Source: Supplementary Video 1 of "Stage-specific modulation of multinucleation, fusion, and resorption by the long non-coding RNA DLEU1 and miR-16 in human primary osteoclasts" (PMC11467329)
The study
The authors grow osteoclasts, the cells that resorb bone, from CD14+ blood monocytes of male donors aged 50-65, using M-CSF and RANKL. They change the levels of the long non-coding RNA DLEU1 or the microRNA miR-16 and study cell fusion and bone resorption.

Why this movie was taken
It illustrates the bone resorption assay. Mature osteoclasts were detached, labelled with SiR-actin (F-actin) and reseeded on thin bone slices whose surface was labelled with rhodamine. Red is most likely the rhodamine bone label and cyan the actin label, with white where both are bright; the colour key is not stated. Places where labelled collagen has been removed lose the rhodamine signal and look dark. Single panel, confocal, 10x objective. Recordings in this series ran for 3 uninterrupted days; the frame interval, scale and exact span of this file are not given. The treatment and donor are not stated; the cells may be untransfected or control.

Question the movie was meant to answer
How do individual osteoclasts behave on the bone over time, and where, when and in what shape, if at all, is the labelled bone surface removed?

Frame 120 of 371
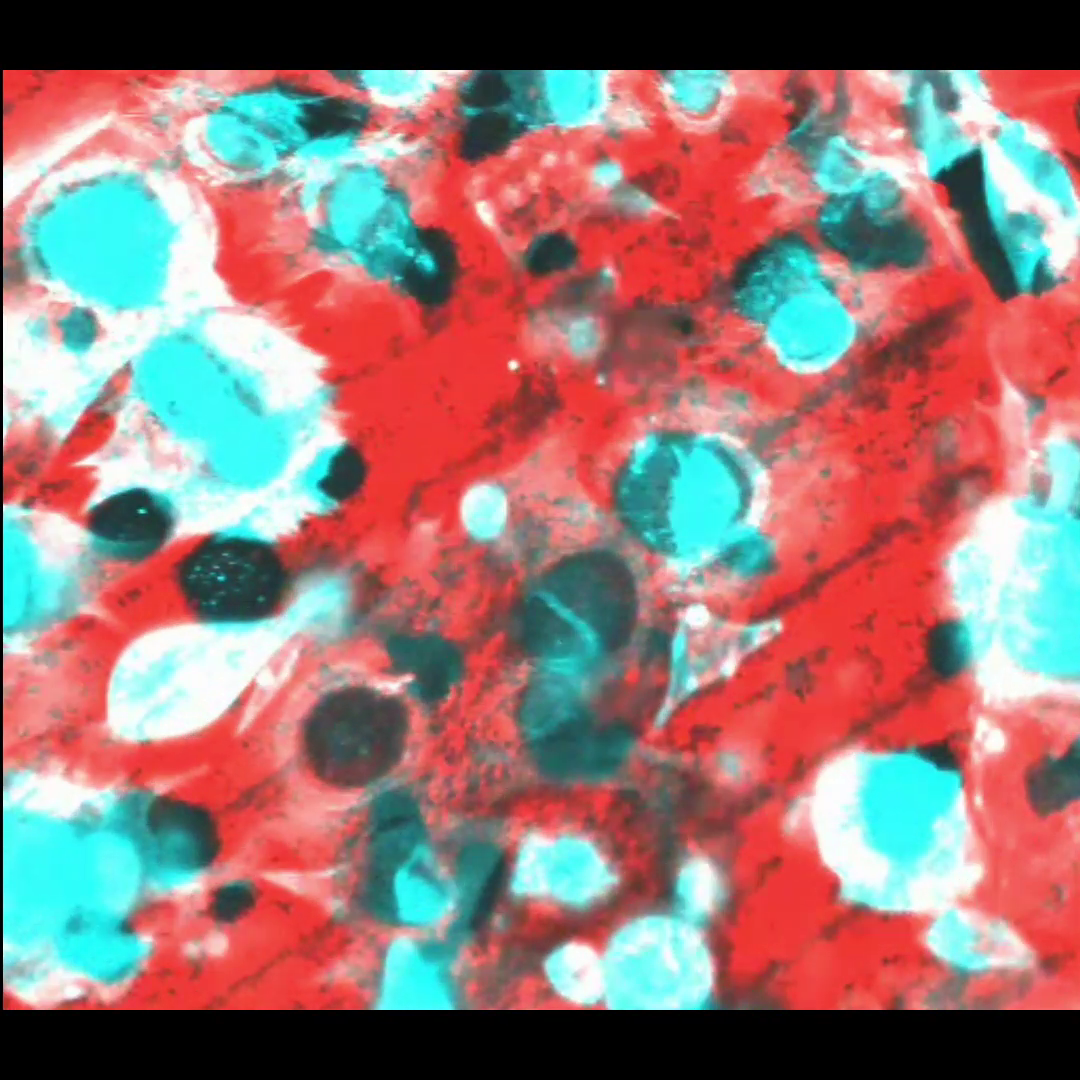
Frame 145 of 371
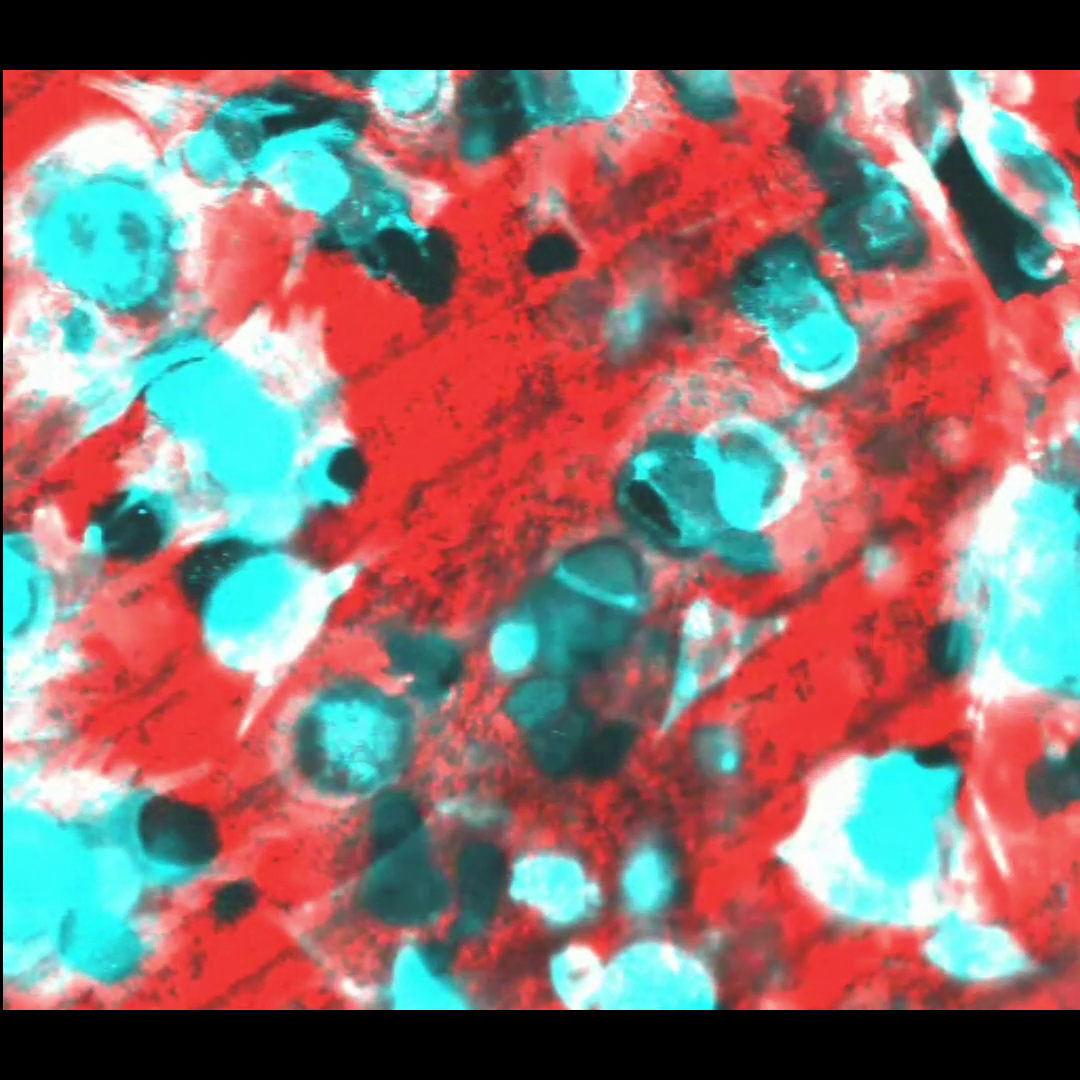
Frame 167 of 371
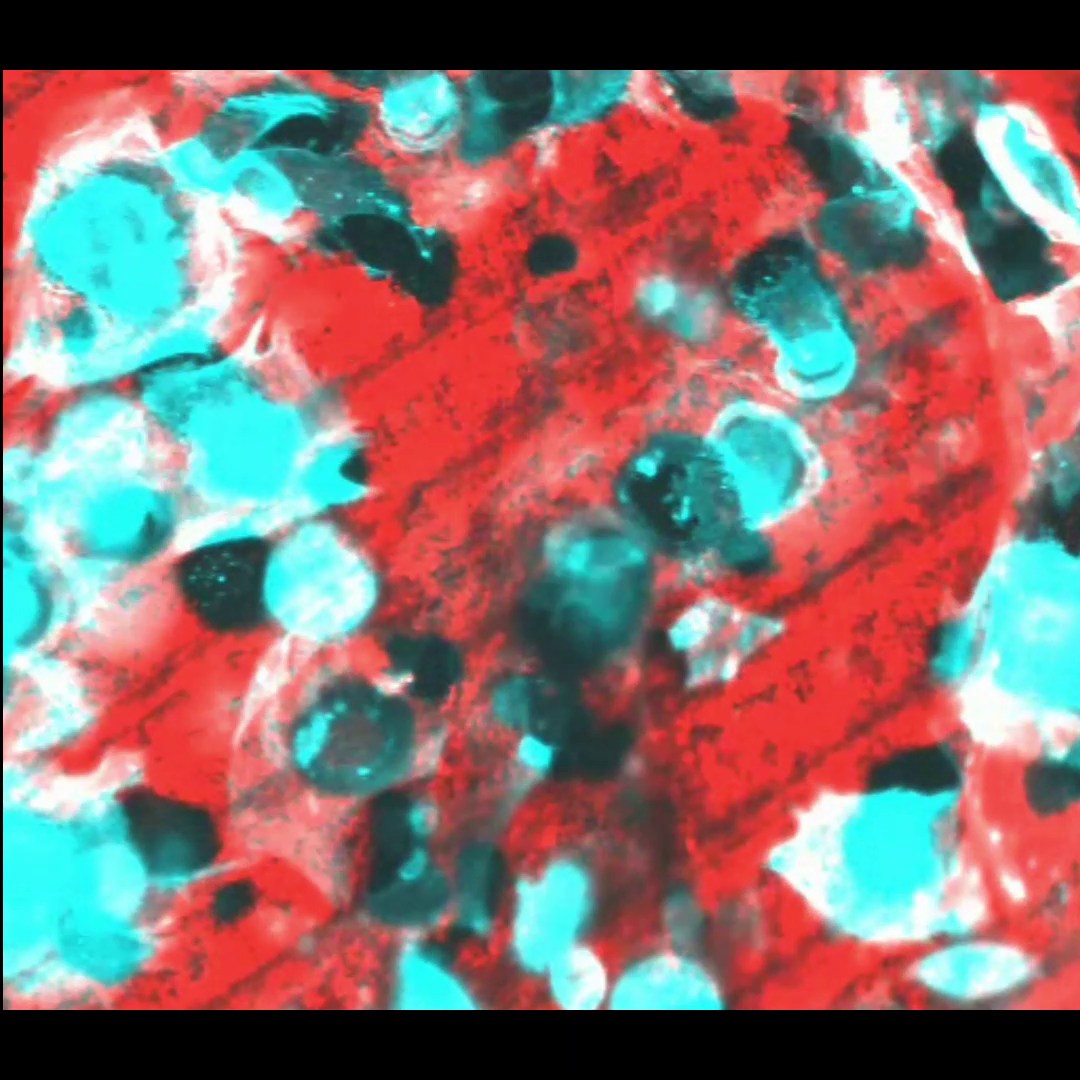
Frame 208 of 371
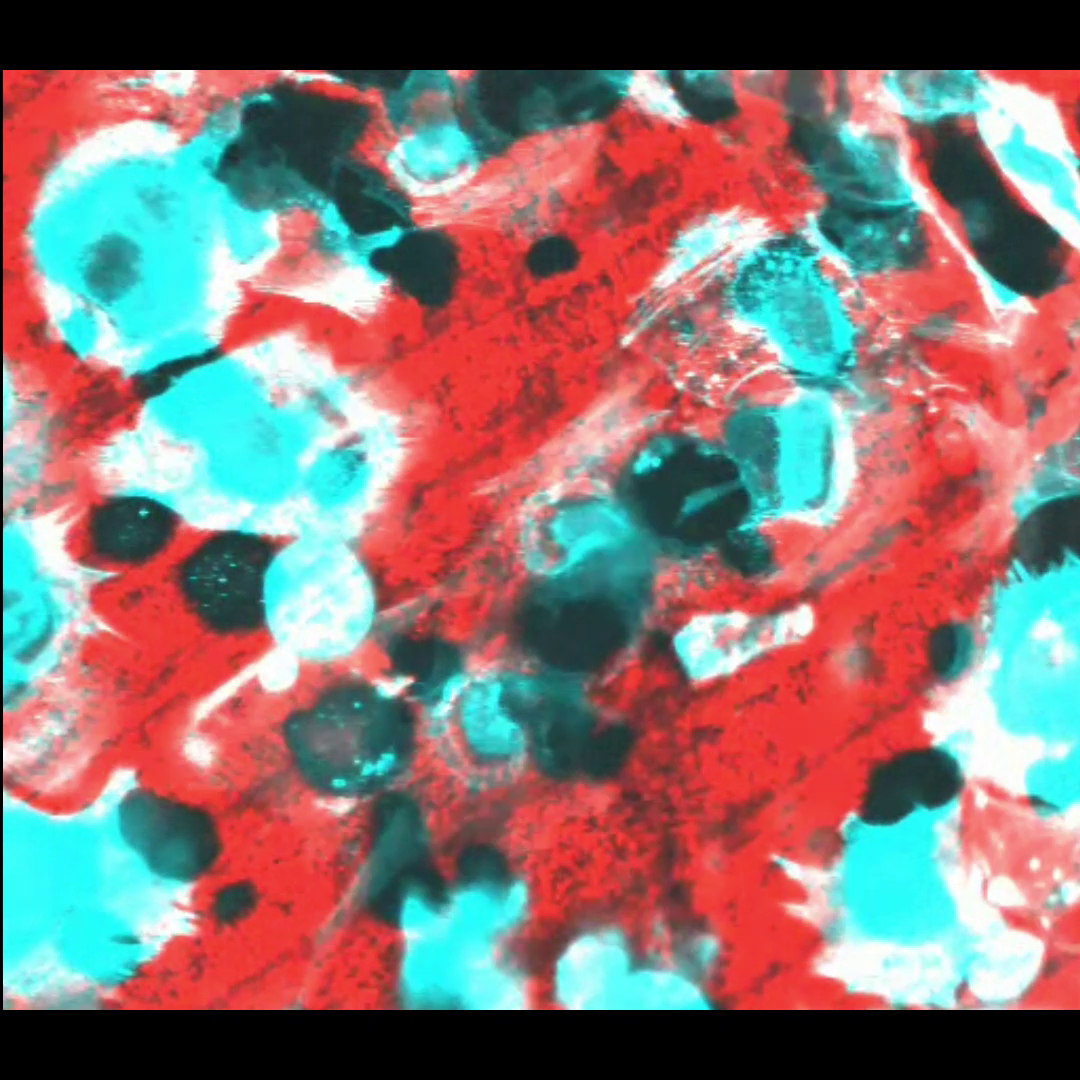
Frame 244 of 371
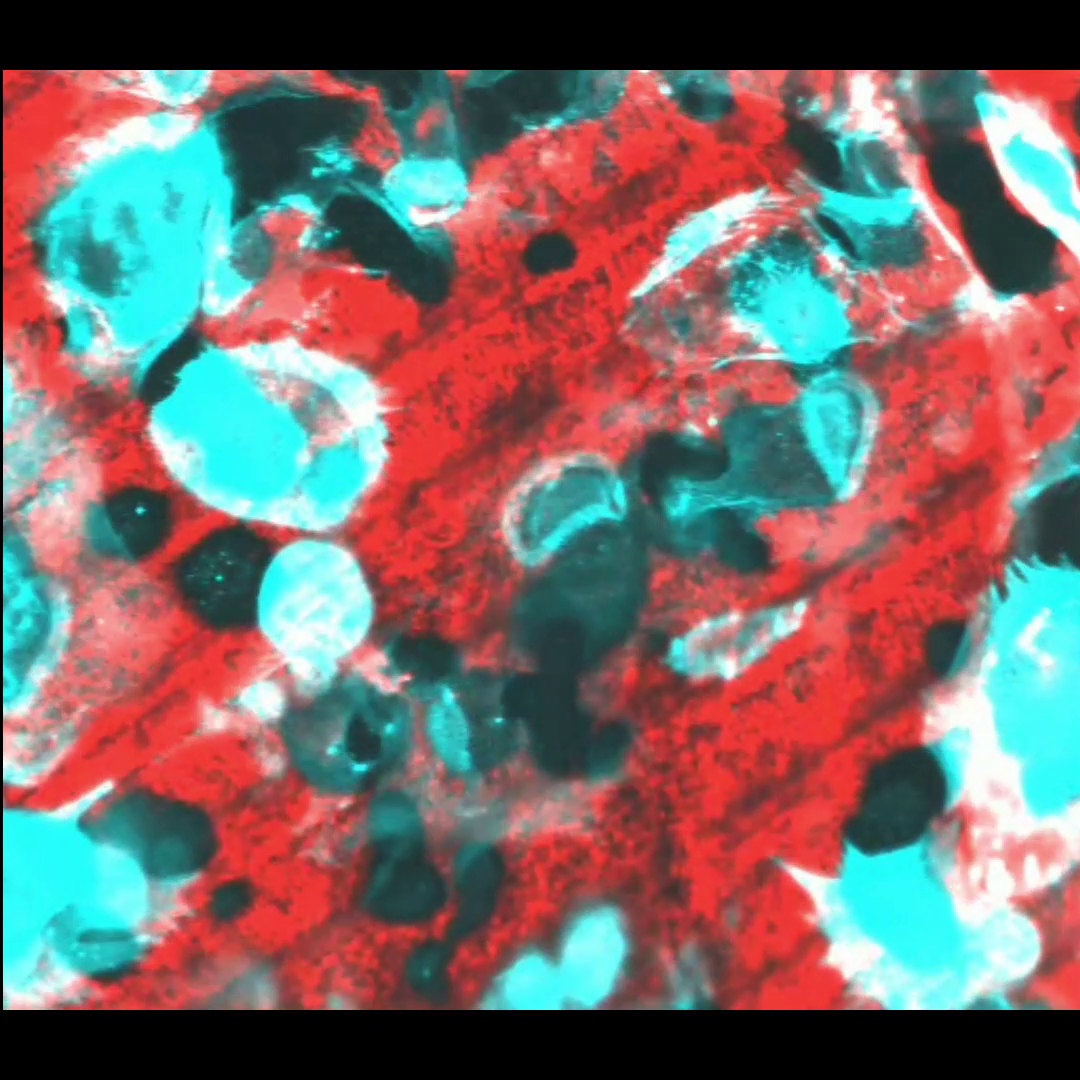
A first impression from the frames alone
One osteoclast twice goes to a hovering round body that is then no longer seen. Seen: a defocused actin-positive sphere stays near one spot from about 64 to 127. The teardrop cell's tip points to it and touches it at about 116-138. By 145 the sphere is not distinguishable and the osteoclast has rounded up and turned back. At 317-327 another blurred body sits beside the lower-left pit, and by 338 the same osteoclast appears to occupy that place. Established: osteoclasts fuse with mobile precursors and can engulf cells. Inference: fusion, engulfment or guided contact could explain why this cell stopped leaving its site. The sphere could also be the cell's own raised lobe, or simply be covered by it.

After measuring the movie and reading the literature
Hovering bodies moved on, not taken up
Two blurred round bodies seemed to vanish after meeting one bone-resorbing cell, but in the full frames neither (0 of 2) is seen being taken up; both appear to shift onto other osteoclasts, where their final fate cannot be seen.

The tests that would settle fusion or engulfment (z-stack, nuclei, two cytoplasmic colours) cannot be run on this file. What can be asked is whether the bodies are lost into this osteoclast. Uptake is seen in 0 of 2 episodes.

The first reader saw an osteoclast go twice to a blurred, actin-positive sphere that then vanished. The spheres are real. The first lies out of focus near a resorbing neighbour well before the osteoclast comes near. It drifts upward rather than staying put. The osteoclast, having left its pit, spreads into a teardrop whose tip overlaps the sphere at about frames 116-141. In the frames the first reader did not have, the sphere parts from the tip: at 142 it lies in the gap to a larger osteoclast above, and by 144-146 it overlaps that cell's edge. Green falls at the tip and peaks in the gap at 142-143, and the bone label dims at the upper rim, while bare bone does not change. Red in the gap itself is not orderly, and green at the upper rim is saturated. The teardrop's area had grown to 16,258 px by 117, mostly before contact, then fell below its starting value. Area is not volume, but there is no net gain.

A second sphere is beside the lower-left trench from 313. The osteoclast, until then rounded on its pit, spreads toward it from about 323. By eye the sphere moves toward the trench-making cell at 331-332, and from 333 a blurred patch lies over that cell's actin crescent and remains to the end. My automatic track did not reproduce this last shift, so the second episode rests on visual matching. The osteoclast fills the emptied place at 333-338. The trench cell shows no brightness step at transfer. It brightens later, unlike a dark-trench control, but stays below its own earlier level; fusion there is neither shown nor excluded.

The best reading, inferred, is that the two bodies are loosely attached mobile round cells that pass from one osteoclast to another. I put the chance that this osteoclast took up neither at about 82%. Their identity, why the osteoclast turned back, and their final fate are untested.

The source paper scores resorption, not contacts, in these recordings, and studies fusion, including 'from top', in another assay. The nearest paper opened, PMC10978898, already reports fusion during resorption in the same kind of assay; crawling onto a partner and short contacts before fusion are also published. Nothing established is left as new. One movie, two episodes, no replicate.

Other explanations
(a) The osteoclast fused with or engulfed at least one body, about 9%. FOR: overlap at 116-141, later rounding; possible edge contact at 330-332; the automatic track did not show body 2 leaving. AGAINST: body 1 apart at 142-144, no net area gain, patch on the trench cell from 333. 
(b) A body is a raised lobe of this osteoclast (or, for body 2, of the trench cell), about 6%. FOR: blur at the contact. AGAINST: body 1 exists apart before contact and parts at 142; body 2 resembles one seen earlier over another pit. 
(c) Focus or display artefact, about 3%. AGAINST: drift negligible; a red shadow accompanies the cyan signal at the upper rim. 
Separate question, fate after leaving: fusion 'from top' with the next osteoclast, or lying over it. FOR fusion: trench-body green rises after about 341, not shared by the dark-trench control; body 1 is not resolved again. AGAINST: no step at transfer, earlier level higher (206 at 296), patch still visible at 371, upper cell saturated. Cannot tell. Guided contact (tip growing toward body 1) is not excluded; n=1.

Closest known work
Nearest: PMC10978898 (passages opened). Same kind of assay (SiR-actin, rhodamine-labelled bone, 10x, aperture 2.0, plane 20.2 um); reports osteoclasts fusing while resorbing, with 30-50% higher speed. Differs: fusions were scored there; here none is shown. 
PMC6221100 (passages opened): human fusion modes; 'from top', one cell crawling on its partner before fusing, 5.2% of events. Similar geometry; no fusion shown here. 
PMC3349023 (passages opened): short contacts by membrane extensions before fusion; motile small mononuclear cells beside fusing and dividing osteoclasts. Similar contact; mouse cells on plastic. 
PMC5482982 (passages opened): the resorption time-lapse method; my search words returned nothing there on fusion or contact with neighbours. 
PMC4048669, PMC7554939, PMC7938889: abstracts in search only. 
Left as new: nothing established; only a two-episode anecdote of bodies passing between osteoclasts on bone.

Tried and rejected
The weighted-centroid track failed for episode 1: it caught the neighbouring pit cell and saturated tip and stayed near (320,630) while the body was elsewhere. For episode 2 it held the body at 313-328 but did not show the shift seen by eye at 331-332; I kept the visual reading and lowered the probability. A threshold segmentation merged the body with cells. Teardrop areas at 98, 153, 180 and 196 merged with neighbours and were discarded. Uptake of body 2 by the trench cell as the cause of its late brightening was not accepted: no step at transfer and a higher level earlier. The pit control in a check is not a clean control, since a cell entered it (72 to 149).

